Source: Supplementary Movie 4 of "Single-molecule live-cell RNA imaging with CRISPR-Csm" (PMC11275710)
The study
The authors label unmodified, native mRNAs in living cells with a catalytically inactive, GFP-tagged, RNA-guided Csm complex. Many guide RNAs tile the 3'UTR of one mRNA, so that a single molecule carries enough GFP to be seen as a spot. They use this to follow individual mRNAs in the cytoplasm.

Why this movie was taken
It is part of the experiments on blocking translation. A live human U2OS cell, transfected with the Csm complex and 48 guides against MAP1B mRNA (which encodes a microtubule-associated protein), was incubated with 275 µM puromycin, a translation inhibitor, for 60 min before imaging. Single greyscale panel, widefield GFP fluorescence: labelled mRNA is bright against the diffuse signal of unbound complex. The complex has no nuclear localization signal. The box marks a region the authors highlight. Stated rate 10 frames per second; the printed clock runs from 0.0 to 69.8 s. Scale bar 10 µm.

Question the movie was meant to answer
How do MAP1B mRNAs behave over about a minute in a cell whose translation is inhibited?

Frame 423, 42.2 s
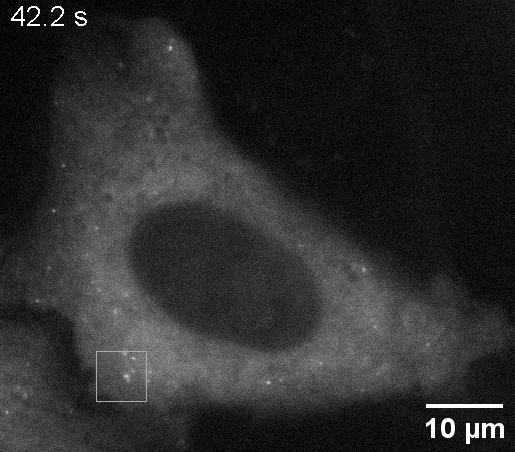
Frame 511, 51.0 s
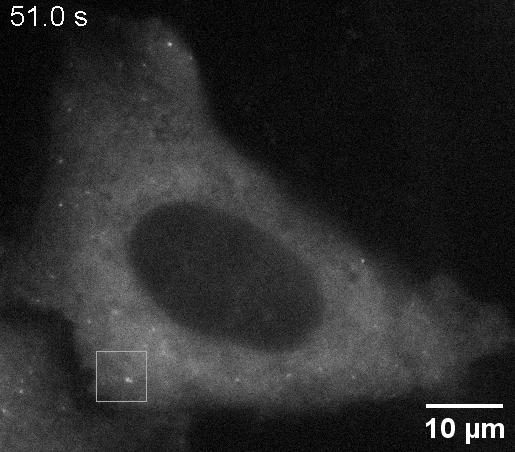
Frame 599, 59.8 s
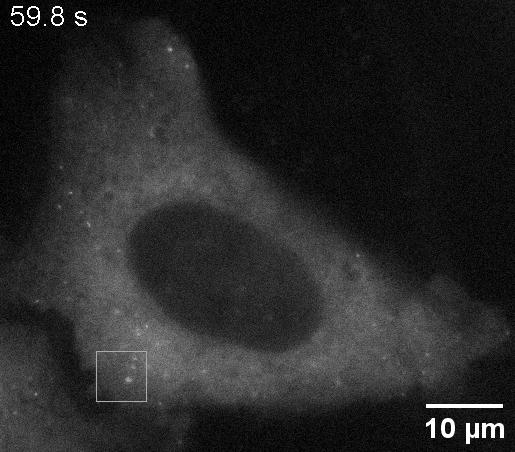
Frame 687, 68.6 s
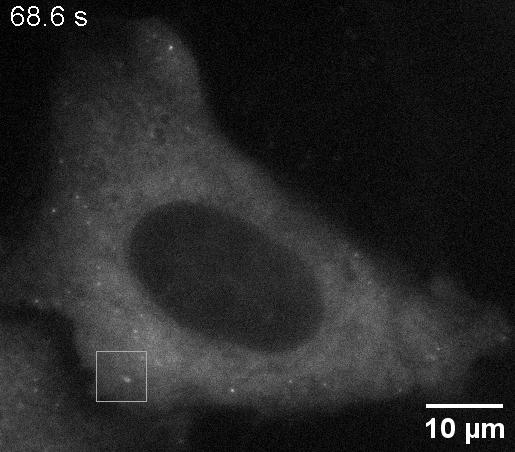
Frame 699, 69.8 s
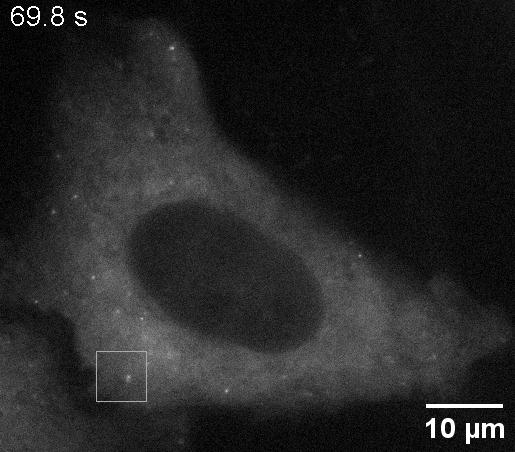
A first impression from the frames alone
Directed mRNA run along the cell edge an hour into puromycin. Seen: after about 1 µm of back-and-forth, a punctum travels roughly 4-5 µm along the margin without a visible reversal at about 1.6 µm/s, then stops. It dims briefly midway. Inference: a short motor run on a margin-parallel microtubule, suggesting transport does not need ongoing translation. The switch from jitter to run to pause within one track could show motor engagement on a native mRNA. It is a single event.

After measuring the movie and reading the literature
One mRNA's brief fast run, translation blocked
In one cell treated with a translation blocker, one labelled MAP1B mRNA spot of 162 tracked wobbles near the cell edge and then seems to travel about 5 µm in 3 seconds, which fits the fast transport under this drug that the paper already reports from other events.

MAP1B mRNAs in U2OS cells can be carried in fast straight runs, and the source paper asks whether that needs translation. The candidate is one spot, of 162 tracked in one puromycin-treated cell, that wobbles at the lower edge and then seems to run. Two things cannot be tested here: whether a motor or microtubule is involved, and what happened in frame 672, which the decoded set lacks.

The displacement is there. Between frames 661 and 693 the spot shifted 5.2 µm in 3.2 s, about 1.6 µm/s, with almost no backward step. Diffusion at the rate it showed beforehand (D about 0.17 µm²/s) would rarely do this (P about 6e-6). Shuffling the directions of its own steps gives p of about 1e-4, or 0.02 corrected for 162 tracks. Drift and flow are negligible.

The description is only partly right. The spot leaves the margin, from 0.3 to 2.2 µm inside it. A straight first second is followed by a 1 µm sideways jump at frames 671-673, then a slower stretch with near-stalls and a near-disappearance. The final pause is watched for about a second. A stricter linking limit breaks the track at the jump, each half alone is weak evidence, and the number of long displacements in this movie is no more than chance (2 against 2.3 expected).

A swap between two mRNAs is therefore the main rival. Simulated diffusing, blinking spots at the same density, linked the same way, gave an equally long and straight track in 0 of 24 movies at D 0.17 and 1 of 24 at D 0.3. The simulation ignores focus and clustering. NOTCH2 mRNAs gave none of at least 4 µm with straightness 0.7 in 153 tracks. The same analysis finds cleaner runs in both other MAP1B movies: 1 of 66 tracks in puromycin and 6 of 54 untreated with p < 0.005. I put a short motor-type run at about 70% and a swap at about 18%. The motor is inferred.

The biological point is already the authors': MAP1B transport persists in puromycin, at 1.5 µm/s over 35 events against 1.3 µm/s over 39 untreated, with plateau-run-plateau kymographs, repeated in the journal version. Nocodazole-sensitive runs of other single mRNAs, with KIF1C shown carrying one of them, are published. The authors use Movie 4 only for granule fusion, so this event is undrawn, but it adds one ambiguous example to a reported class. Its inward direction is the only less expected feature.

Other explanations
1. Identity swap between two mRNAs at 671-673 or 679: about 18%.
FOR: the 0.99 µm jump is perpendicular to the preceding motion, and the 6.5 px linker splits the track there. A weak 3.4-sigma peak lies near the old position at 673. Uncorrected P under diffusion for each half is only 0.0018 (661-671), 0.0048 (673-693) and 0.019 (673-687).
AGAINST: no peak at the new position in 671 and none above 3 sigma at the old position in 675-677. Simulated swaps rarely give it (0 of 24, 1 of 24), but the simulation assumes uniform density and has no focus changes. Removing the jump leaves 4.8 µm, p = 2e-5, a test that presumes one molecule.

2. A lucky diffusive stretch, or faster diffusion once off the edge: about 9%.
FOR: corrected p about 0.02; at D 0.3 net >=5.17 µm appears in 21 of 7,745 simulated tracks, though only 1 is that straight.
AGAINST: P about 6e-6 at its own D.

3. Drift, flow or edge movement: about 3%.
AGAINST: texture and edge stay put.

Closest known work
Nearest: PMC11275710 (source, opened). Same mRNA, drug, kind of run, speed and conclusion. What is left as new: only one more example, in another cell, directed inward from the nearest edge.

PMC12700784 (Nature Biotechnology version, opened by keyword): same statements and numbers.

PMC8594469 (opened by keyword): Net1 and Rab13 reporter mRNAs. Long directed tracks (>4 µm, linearity >0.7) are about 3-6% of tracks and absent in nocodazole; KIF1C carries Net1 mRNA at 2.6 µm/s. Differs: MS2 reporters, other mRNAs, motor tested.

PMC12002053 and PMC6139529: abstracts seen only, not opened; microtubule-based mRNA trafficking.

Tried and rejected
Drift, repeated frames and local flow: rejected. First linker (6.5 px) missed the run by splitting it at the 7.4 px jump; 8.5 px recovered it as the top track, so the result depends on the linking limit. Counting long displacements: no excess here (2 observed, 2.3 expected). Linker swaps among diffusing spots: simulated, rarely sufficient. NOTCH2 as negative control: no run of comparable length and straightness in 153 tracks. Comparing run frequency between treated and untreated: not attempted, one cell each.

